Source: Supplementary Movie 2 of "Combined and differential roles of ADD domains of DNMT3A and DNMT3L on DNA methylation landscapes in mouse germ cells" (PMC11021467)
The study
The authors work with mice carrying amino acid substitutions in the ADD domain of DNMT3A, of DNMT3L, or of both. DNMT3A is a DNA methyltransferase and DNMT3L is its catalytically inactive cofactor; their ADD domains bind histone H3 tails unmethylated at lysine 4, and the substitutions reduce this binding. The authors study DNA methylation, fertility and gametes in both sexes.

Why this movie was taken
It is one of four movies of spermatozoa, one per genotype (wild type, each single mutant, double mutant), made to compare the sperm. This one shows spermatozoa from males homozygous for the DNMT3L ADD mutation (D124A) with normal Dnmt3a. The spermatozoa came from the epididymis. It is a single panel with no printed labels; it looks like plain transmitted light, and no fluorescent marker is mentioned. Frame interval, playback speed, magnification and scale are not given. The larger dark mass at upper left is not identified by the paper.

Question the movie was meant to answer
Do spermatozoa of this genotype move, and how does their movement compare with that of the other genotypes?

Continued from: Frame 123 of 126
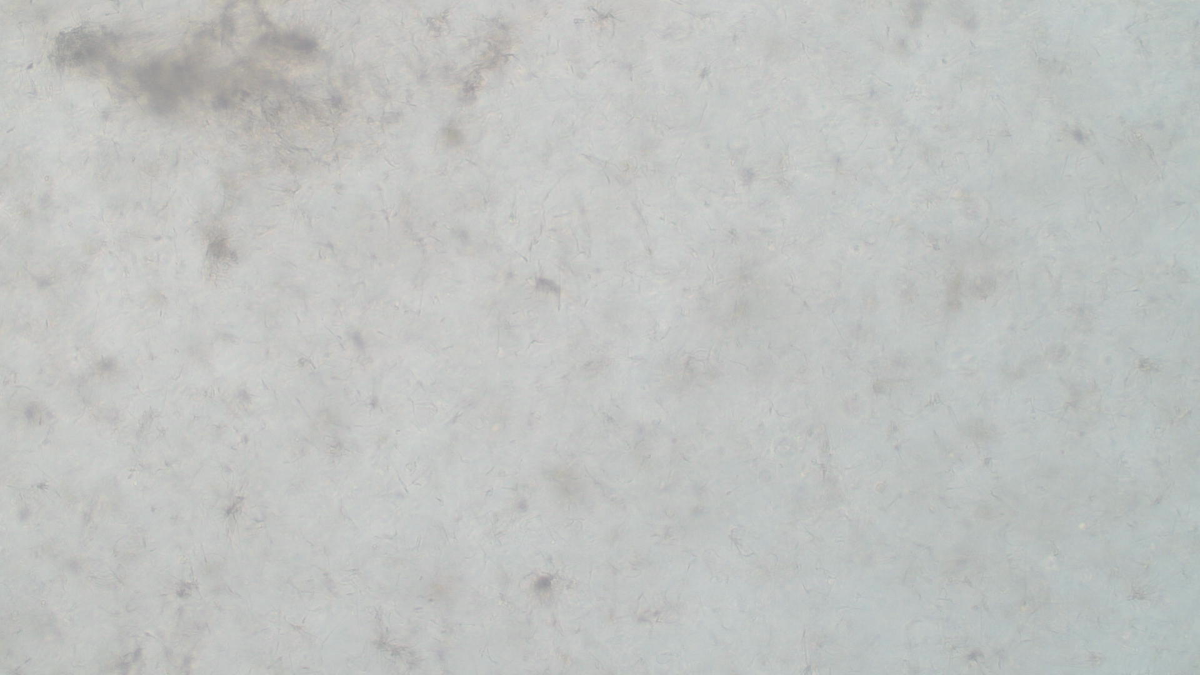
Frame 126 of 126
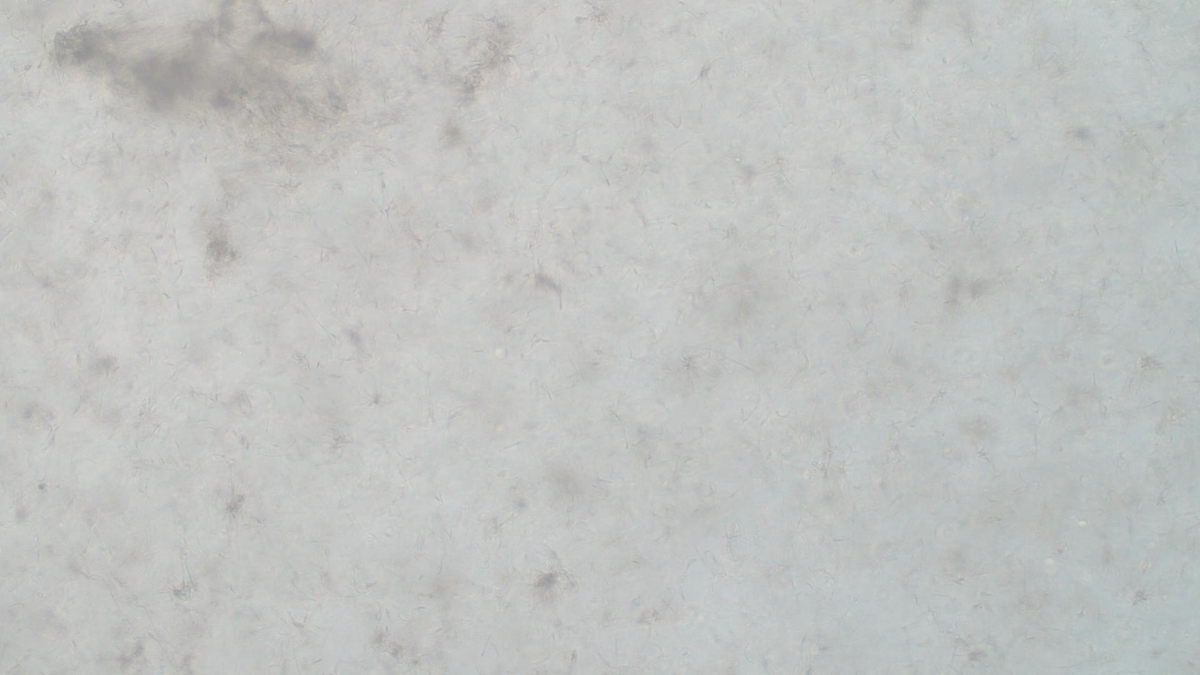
The free DNMT3L-mutant sperm are still beating when the movie ends. Most fine threads can be matched between consecutive frames, having moved or bent only a little, but after about five frames few remain where they were, whereas the aggregates barely move. The blurred clump keeps its dense core in place while only its thready fringe shifts, and the small bristly bundle below it does the same, as expected if sperm held together bend their tails without net travel. The attached knob of the dark mass looks crisper and darker, more likely through focus than through gaining cells.

A few short threads beside the clump stay put, so some sperm are probably immotile or stuck, and the motile fraction remains uncounted.

Weakened H3K4-unmethylated tail binding by DNMT3L thus leaves sperm with working flagella and fuel. That fits DNMT3L acting mainly before the flagellum is built: in other work its transcripts peak in prenatal germ cells, with only low levels in spermatids (PMC2212652). Subtler defects in speed or direction would need tracking against the other genotypes.

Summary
Epididymal sperm swim when axonemal dyneins, fuelled by ATP, slide microtubules and bend the flagellum. DNMT3L acts mainly far earlier, helping DNMT3A methylate the prospermatogonial genome, so these cells test whether germ cells with weakened DNMT3L ADD binding can still become working sperm. No clock is shown, and the file skips and repeats some frames, so times are frame numbers.

At frame 1 the sperm lay dense and in many orientations, some in star-shaped clusters. By frame 17 free cells were rearranging independently, and they continued to frame 126 without measurable decline. Most threads matched between consecutive frames, but only about a fifth of the dark points sampled among the cells were still in place after five. Tails in small clusters visibly swept to new angles (frames 1–15, 94–126) while the clusters travelled little, probably because the thrusts of their cells largely cancel. A few threads stayed still near the end, so some sperm may be immotile or stuck.

The dark mass crept outward as a whole and slowly deformed. Its outward tip swung upward and became a rounded knob by 79, then rose further and looked bristly by 116, while remaining attached. It is probably soft, sperm-laden material, though its identity is unproven.

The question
Yes, many sperm from DNMT3L D124A homozygous males move: free threads change place and angle independently throughout, while nearby aggregates stay almost in place. Clusters shifting in different directions between frames 94 and 104 argue against stage drift or one uniform current.

The comparison can be made only coarsely, from the companion movies. Wild-type and DNMT3A single-mutant sperm also rearrange within a few frames, as here. The double-mutant cells are nearly static: about 90% of their dark points are still in place after 20 frames, against about 4% here, 11% in wild type and 2% in the DNMT3A single mutant. The DNMT3L mutation alone therefore does not cause the gross loss of movement seen in the double mutant. Differences among the three motile samples should not be read as speed, because cell density, focus and illumination differ and neither scale nor frame interval is given. Progressive swimming and motile fraction remain unknown, and grossly preserved motility does not exclude a milder defect or establish fertility.

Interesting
First, sperm form persistent clusters, such as the blurred clump with its dense core and moving fringe (frames 116–126). This could reflect head-to-head sticking, incomplete dispersal after release, or altered surface proteins. I am fairly sure of the clustering, but unsure that genotype matters, since small dark clusters also occur in other genotypes' movies. Counting clusters at matched dilution and time after release, in all genotypes, would test it.

Second, the dark mass bends and grows a knob (frames 48–126), with threads moving at its inner fringe near the end. Motile sperm may be deforming a cohesive plug; relaxation, flow or rolling could also do so, and its outward creep, shared with neighbouring clusters, suggests some local flow. Confidence is low to moderate. DNA and flagellar staining would identify its contents, and immobilising the sperm should stop active deformation.

Third, the straight object below the blurred clump keeps its place from frame 48 to the end, yet filaments at its side move and it fans into several beating tails by frames 112–126. It is probably a bundle of stuck sperm, so staying in place does not mean being dead. Confidence is moderate. Viability dye with high-speed tracking would separate stuck, beating and dead cells and give the motile fraction.

